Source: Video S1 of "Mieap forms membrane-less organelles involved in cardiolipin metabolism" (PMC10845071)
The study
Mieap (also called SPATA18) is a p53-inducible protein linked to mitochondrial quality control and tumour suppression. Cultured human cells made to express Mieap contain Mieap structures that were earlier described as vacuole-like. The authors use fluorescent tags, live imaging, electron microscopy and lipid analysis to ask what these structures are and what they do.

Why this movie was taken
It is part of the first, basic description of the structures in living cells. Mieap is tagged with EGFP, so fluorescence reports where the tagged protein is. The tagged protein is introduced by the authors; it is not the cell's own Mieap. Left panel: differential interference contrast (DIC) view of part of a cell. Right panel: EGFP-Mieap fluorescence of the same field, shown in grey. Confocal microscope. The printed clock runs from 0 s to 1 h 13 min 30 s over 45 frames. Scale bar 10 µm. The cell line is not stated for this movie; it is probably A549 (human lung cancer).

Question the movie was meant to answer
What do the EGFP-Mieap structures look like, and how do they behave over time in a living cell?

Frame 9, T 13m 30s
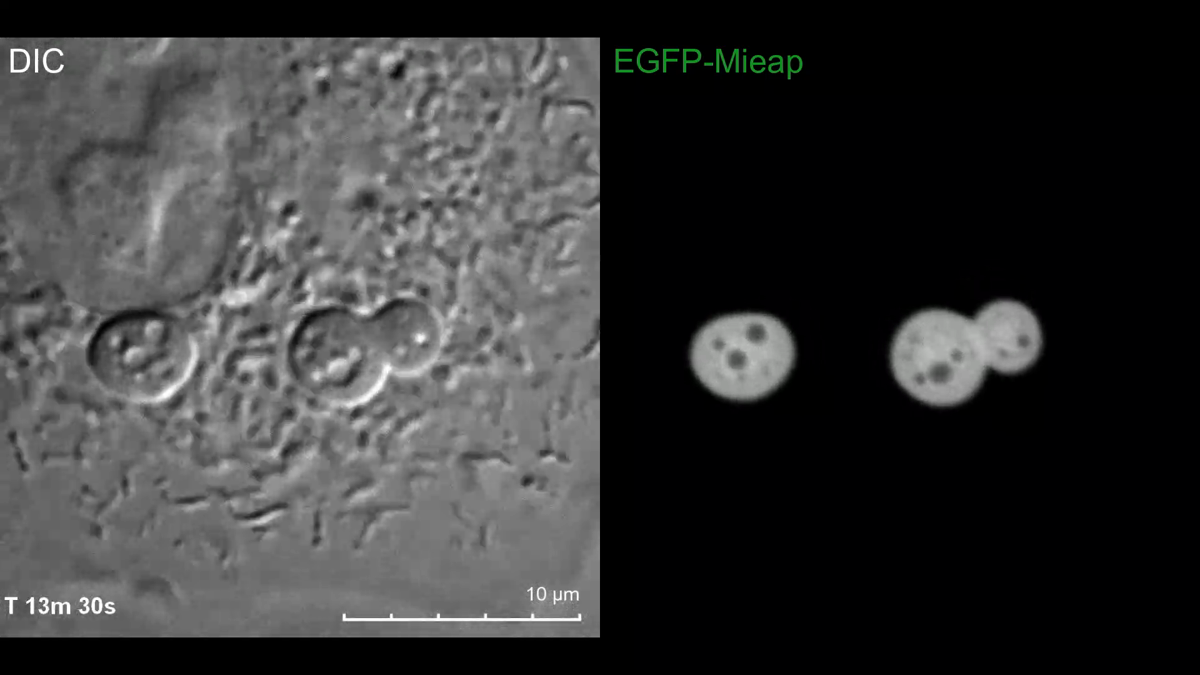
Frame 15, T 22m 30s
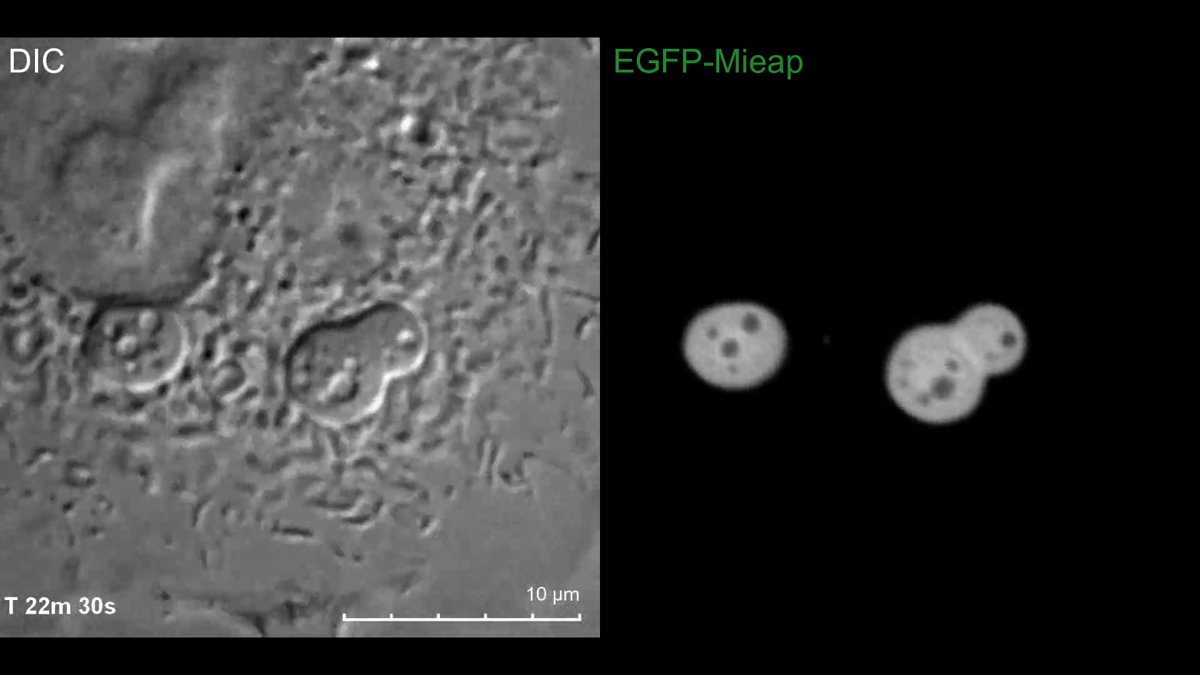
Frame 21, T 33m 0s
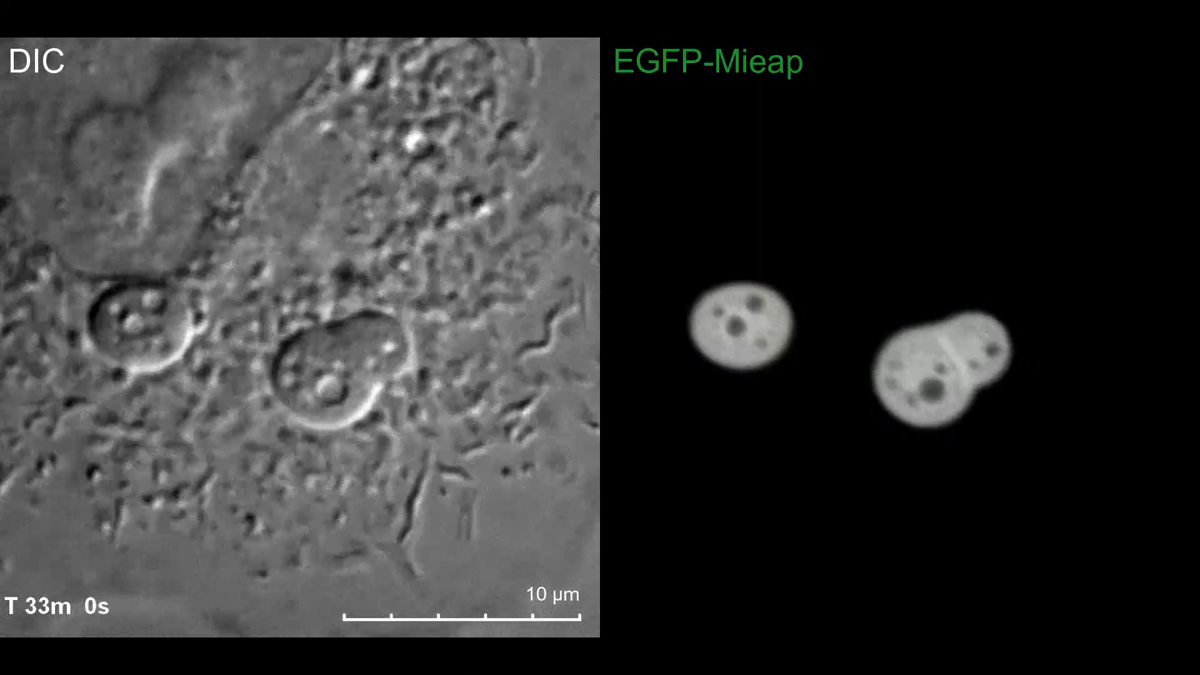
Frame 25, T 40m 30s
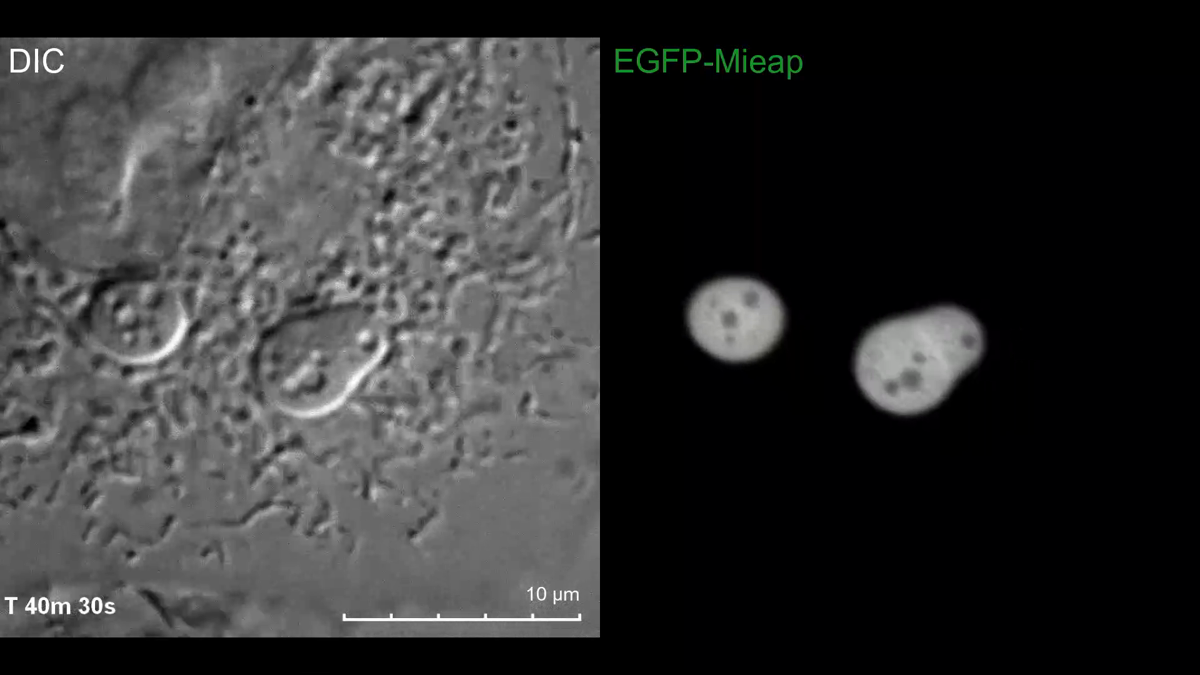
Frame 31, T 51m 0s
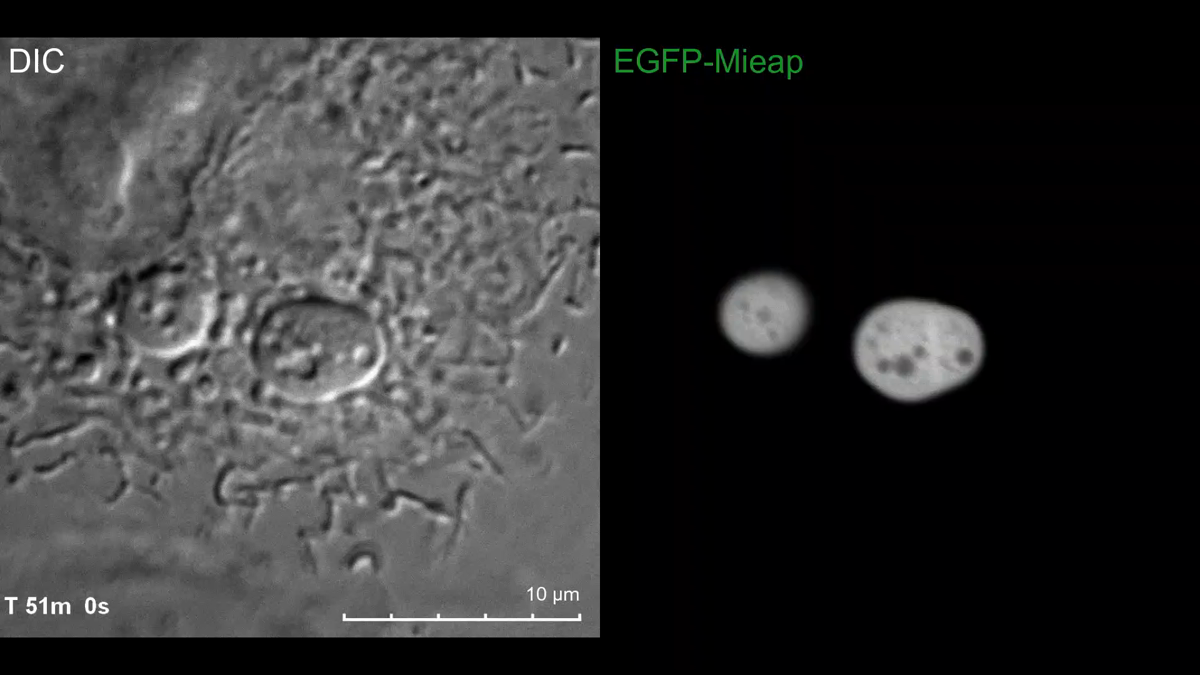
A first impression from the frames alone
A Mieap-rich seam forms at the fusion plane and outlasts the merging of the outlines by about an hour. Seen: as the two outlines join, a narrow band slightly brighter in EGFP-Mieap crosses the neck. It is clearest as a nearly straight line at 25-36 min, looks somewhat broader after 42 min, turns with the body, and is still faintly visible at the end. Known: two simple miscible droplets should lose their interface once a neck has opened. Inference: each body may carry a surface layer (dense Mieap, lipid or a Mieap-binding membrane) that is trapped as a double sheet. The lack of a bright rim on free edges does not exclude this, because a thin single layer would be hidden in the blurred edge while a doubled layer in the interior would show. Compressed or aged material at the contact is an alternative. The outer shape would then relax while the interiors remain partly separate compartments.

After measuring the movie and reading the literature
Merging Mieap bodies keep a bright internal seam
In the one merger filmed, a thin sheet slightly richer in Mieap stayed across the join for about an hour while the pair rounded up into one body; what the sheet is made of, and whether it keeps the two interiors apart, is untested.

This rests on one fusion in one cell in one plane. The tests that would settle mechanism (bleaching one lobe, a z-stack, a membrane label, EM of a similar fusion) do not exist in the material and could not be run.

Mieap bodies are presented as liquid-like droplets, and this movie is the paper's evidence of fusion. Two simple miscible droplets should lose their interface once the neck opens. Here a boundary remains visible. The facing edges are dim before joining. From frame 9 (13.5 min) a thin band, 12-20% brighter than its base in most frames, crosses the neck and turns with the body. Its peak excess beats every strip in unfused or separate bodies in 37 of 37 frames from frame 9 on; frames 7-8 do not pass, and the integrated measure overlaps the controls in six frames. The outline is convex by 42 min, and the band is undiminished at 73 min. It is present in both post-fusion video keyframes, so it is not a compression ghost.

Two measurements hint at its nature. The nearest inclusions halve their distance to the seam, implying about twofold stretch beside it, without a matching loss of excess; the sheet seems to be supplied as contact grows. It also stays near 0.5 um wide, where my estimates from the paper's bleaching data predict about 1.5 um or more for freely mobile Mieap. Both arguments have limits: few inclusions, one plane, codec smoothing in early frames, noisy excess, and a possible immobile fraction.

I favour, at about even odds, a persistent sheet formed from the two surfaces. It fits the outward-facing N-terminus, the surfactant proposal and the enveloping inner-membrane enzymes. The plainer rival is Mieap phase free of the small pale inclusions that dilute it elsewhere. The one electron micrograph of a necked pair shows exactly such an inclusion-poor neck and no septum, which speaks against a membrane. The lack of a bright free rim favours neither side strongly, because blur can hide it.

No other opened movie gave a comparable fusion in the frames sampled. The text and figures read do not mention the seam. The nearest work opened concerns surfactant films that slow condensate fusion in vitro. What is left as new is the retained internal sheet in a living cell; that the two interiors remain separate is a hypothesis.

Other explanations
1. Inclusion-free Mieap phase trapped at the join (about 28%). For: in the EM necked pair pale specks sit in each lobe and almost none in the neck; needs no special layer. Against: a passive band should thin about 2x and dim. The absence of a bright free edge is only weak evidence: in my simulation a 0.4 um, 15% shell would show a small bump and none is seen, but a thinner one would be hidden. This is the strongest rival and is not excluded.
2. Dense, aged or crosslinked, immobile Mieap at the contact (about 13%). For: fusion is very slow; strong-bleach recovery is only 9.9% in 60 s, and an immobile fraction would not spread. Against: it must keep growing in area without dilution.
3. Depth overlap, tilt or lensing (about 6%). For: one plane, refractile bodies, focus drift. Against: the neck is dim at frame 6; the seam survives focus change, rotation and loss of concavity. Needs a z-stack to exclude.
4. Video compression (about 2%). Against: present in keyframes 16 and 31.

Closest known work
Nearest opened: PMC12424167 (keyword passages): amphiphilic proteins film RGG condensates, slow fusion from 0.4 to up to 2 s, and at high dose droplets stay touching unfused. Same: a surface film can impede fusion. Differs: in vitro, seconds, added surfactant. Left as new: a scaffold-rich internal sheet that persists in a living cell while the outline becomes one body.
PMC10845071 (opened; source): same bodies, fusion and surfactant model; seam not described.
PMC3022026 (keyword passages): original Mieap paper; no fusion passage found.
Abstracts only: PMC11788481, PMC8924231, PMC8316449, PMC12232295, PMC11424094 (arrested coalescence, ageing, surfactant clients, interfacial proteins, interface resistance). Five searches found no report of this; a limited title/abstract search.

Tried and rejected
First strip control without inclusion masking: contaminated by dark inclusions, discarded. Random strips in the fused body include the seam itself and are not a control. DIC seam test: alignment failed (offset estimates 640-689 px, correlation under 0.19). Free-edge rim as a decisive test: simulation shows it is not. 'Faint at the end' is contradicted, and marked broadening is unsupported. Repeats: other movies sampled sparsely; no comparable fusion found.

